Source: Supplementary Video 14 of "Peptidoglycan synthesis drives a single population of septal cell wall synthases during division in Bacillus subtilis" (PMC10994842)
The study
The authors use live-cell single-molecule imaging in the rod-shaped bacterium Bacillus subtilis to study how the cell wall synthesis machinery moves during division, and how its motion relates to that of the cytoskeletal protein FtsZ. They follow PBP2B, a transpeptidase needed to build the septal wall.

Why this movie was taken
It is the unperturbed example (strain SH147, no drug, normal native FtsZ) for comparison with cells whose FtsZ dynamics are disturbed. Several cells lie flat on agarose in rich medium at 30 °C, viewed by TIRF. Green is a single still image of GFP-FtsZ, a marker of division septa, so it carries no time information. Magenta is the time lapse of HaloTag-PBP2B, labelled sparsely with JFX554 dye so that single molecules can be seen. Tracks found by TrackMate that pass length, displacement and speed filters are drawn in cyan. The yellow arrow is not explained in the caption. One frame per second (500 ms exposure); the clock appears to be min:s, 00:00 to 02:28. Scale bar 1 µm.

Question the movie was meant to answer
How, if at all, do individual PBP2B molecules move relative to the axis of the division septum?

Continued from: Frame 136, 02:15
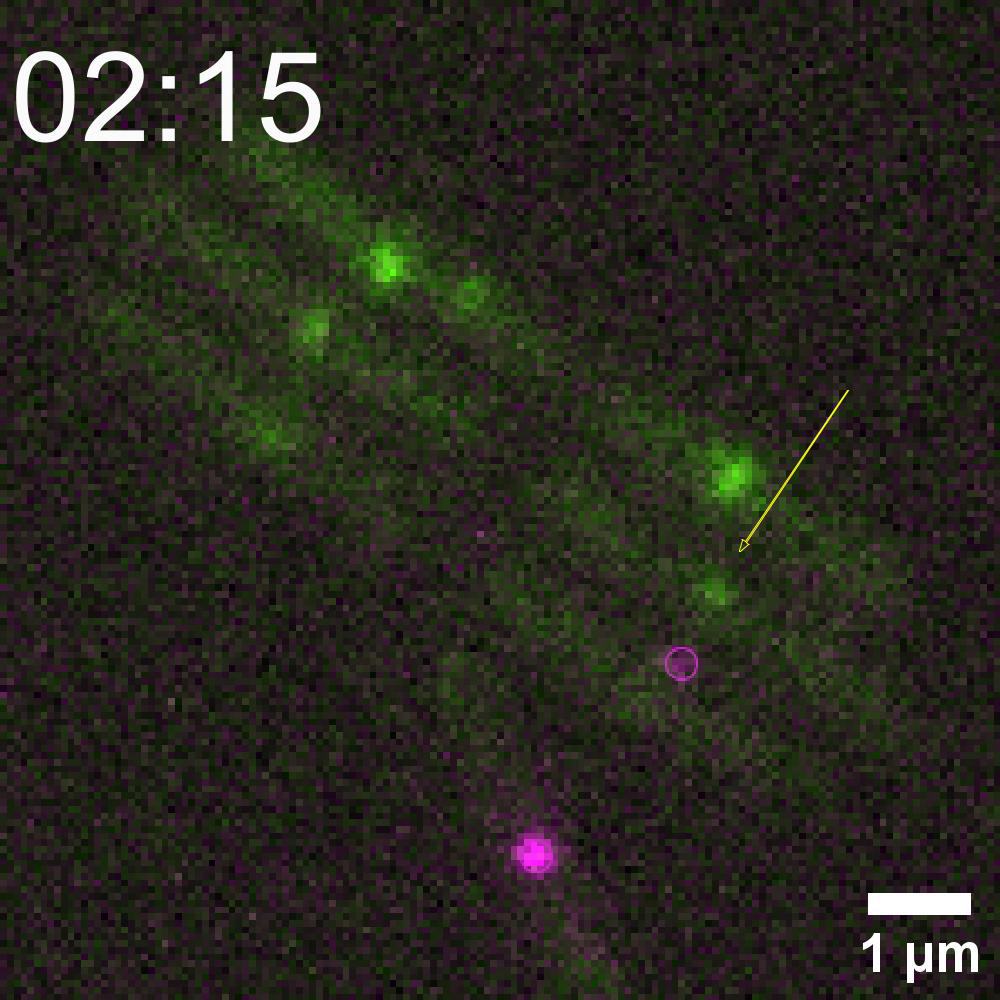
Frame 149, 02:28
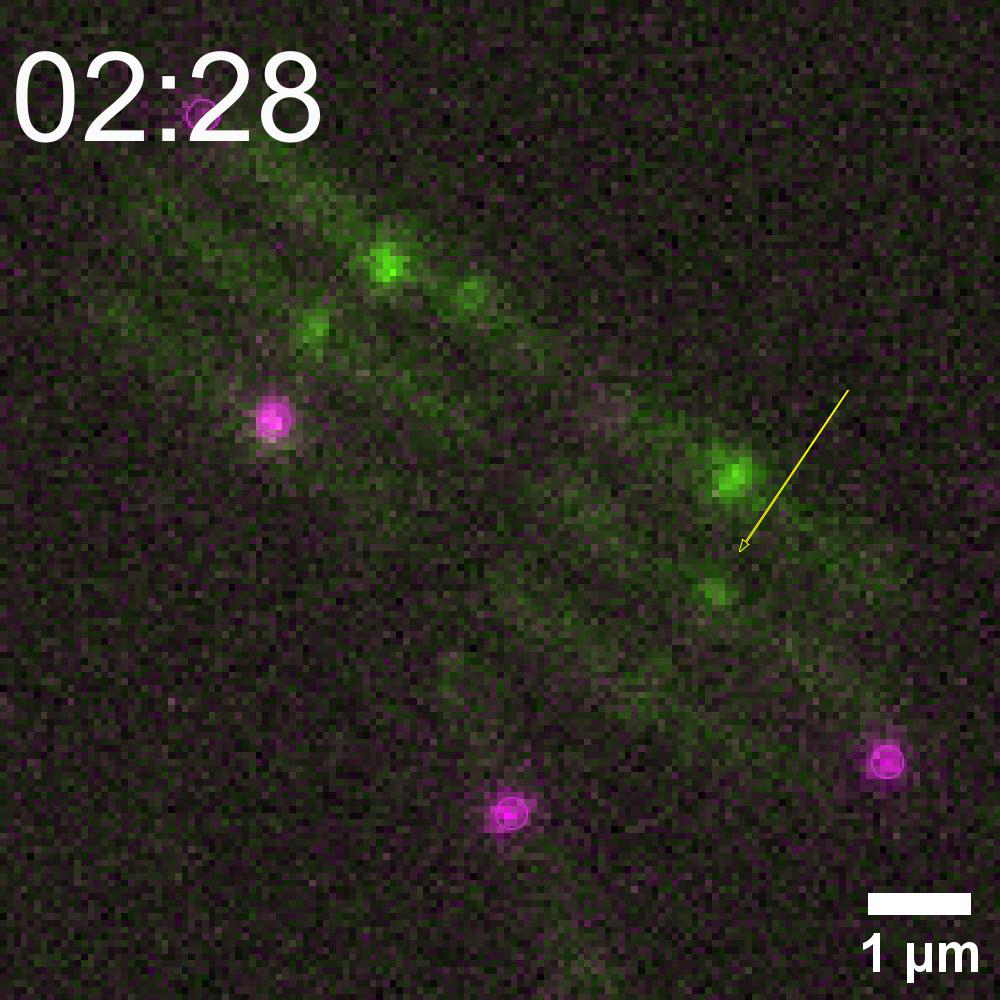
A PBP2B molecule in the leftmost cell now seems to be caught at its division site. It appears by 02:22 about 0.25 µm from the FtsZ focus, shifts roughly 0.3 µm mainly along the rod by 02:24, then stays almost still until 02:28, about 0.15 µm from the focus centre and within its blur. This resembles a diffusing synthase binding the division machinery. At 8 nm/s it would advance only about 0.03 µm in four seconds, so slow synthesis, idle binding and brief confinement look alike, and no track is drawn.

Elsewhere PBP2B still wanders: the lowest cell's spot holds until 02:19, then shifts back and forth by 0.2-0.4 µm. PBP2B beyond the arrowed septum and at the uppermost cell's far end also appears, dims and shifts without a heading.

The arrowed septum gains no second visible labelled molecule, so this movie offers one slow run across the cell axis. Whether synthesis or FtsZ treadmilling drives it needs the perturbed cells.

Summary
*B. subtilis* divides by building a cross-wall where FtsZ filaments gather beneath the membrane. There PBP2B crosslinks new peptidoglycan and works with the glycan polymerase FtsW. In this movie, sparsely labelled PBP2B showed two main behaviours.

At the arrowed FtsZ focus, weak PBP2B signal was present from the start. From about 00:09 it brightened gradually while creeping across the rod at about 12 nm/s, as if one molecule were being carried around the ring toward the glass. It nearly paused from about 00:18 to 00:38 (2 nm/s), then resumed on the same heading at 12 nm/s. It was lost abruptly at 00:53-00:54, by bleaching or unbinding, after about 0.35 µm, averaging 7-8 nm/s with the pause. That pace suits processive wall synthesis, though this movie alone cannot identify the motor. No second labelled molecule was seen there.

Away from the foci, PBP2B mostly moved tens of times faster, reversing, smearing and vanishing within seconds, as expected for membrane diffusion with brief confinement. Detections nearly ceased at 01:50-01:54, then returned. From 02:24 to 02:28, PBP2B in the leftmost cell stayed almost still near its FtsZ focus, perhaps newly captured.

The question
PBP2B at the division site can move directionally along the septal axis, around the cell's circumference and within a few degrees of perpendicular to its long axis. The track growing from 00:19 to 00:51 and complete at 00:54 shows this. Fixed spots elsewhere shifted by no more than about 0.04 µm, so drift does not explain it. Off-septum molecules, for example at 01:17-01:29 and 02:11-02:15, keep no lasting heading and earn no track.

The movie answers the question partly: the direction is clear for one molecule, but one run cannot give a population speed, the fraction moving or the usual run length. The track filters favour displaced molecules, so stationary septal PBP2B could be missed. With FtsZ a single still, the movie cannot show whether FtsZ treadmilling drives the motion. The companion movies with PC190723 or FtsZ(G106S) also show septal PBP2B tracks running across the rod, about 0.3-0.5 µm long and of the order of 10 nm/s. These few examples suggest that normal FtsZ dynamics are not needed for such a run.

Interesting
1. The septal molecule nearly paused at about 00:18-00:38, then continued the same way at its earlier speed. It may have waited for precursor or an activator without leaving its track. Confidence is moderate that the speed changed, since the advances (0.12 and 0.16 µm) far exceed the roughly 0.01 µm scatter of a fixed spot, but low for the cause, from one molecule. Pause statistics from many tracks, with lipid II supply varied, would test this.

2. PBP2B in the leftmost cell hovered 0.3-0.55 µm from FtsZ at 02:11-02:14 without joining it, and PBP2B there slowed close to the focus by 02:24. Synthases may search by diffusion and often fail to bind. Confidence is low, since identity is lost between sightings. Faster imaging with live FtsZ, and PBP2B mutants that cannot bind the divisome, would help.

3. In the arrowed cell, all off-septum PBP2B along its axis appeared on one side of the FtsZ focus, up to 2.3 µm beyond it (00:54, 01:23, 02:28); in the leftmost cell it also kept to one side. A growing septum might hinder exchange between the two halves. Confidence is low: one or two labelled molecules per half would look the same, and the cell between the leftmost and uppermost ones had PBP2B on both sides. Denser labelling, with bleaching of one half at different stages of constriction, would test this.

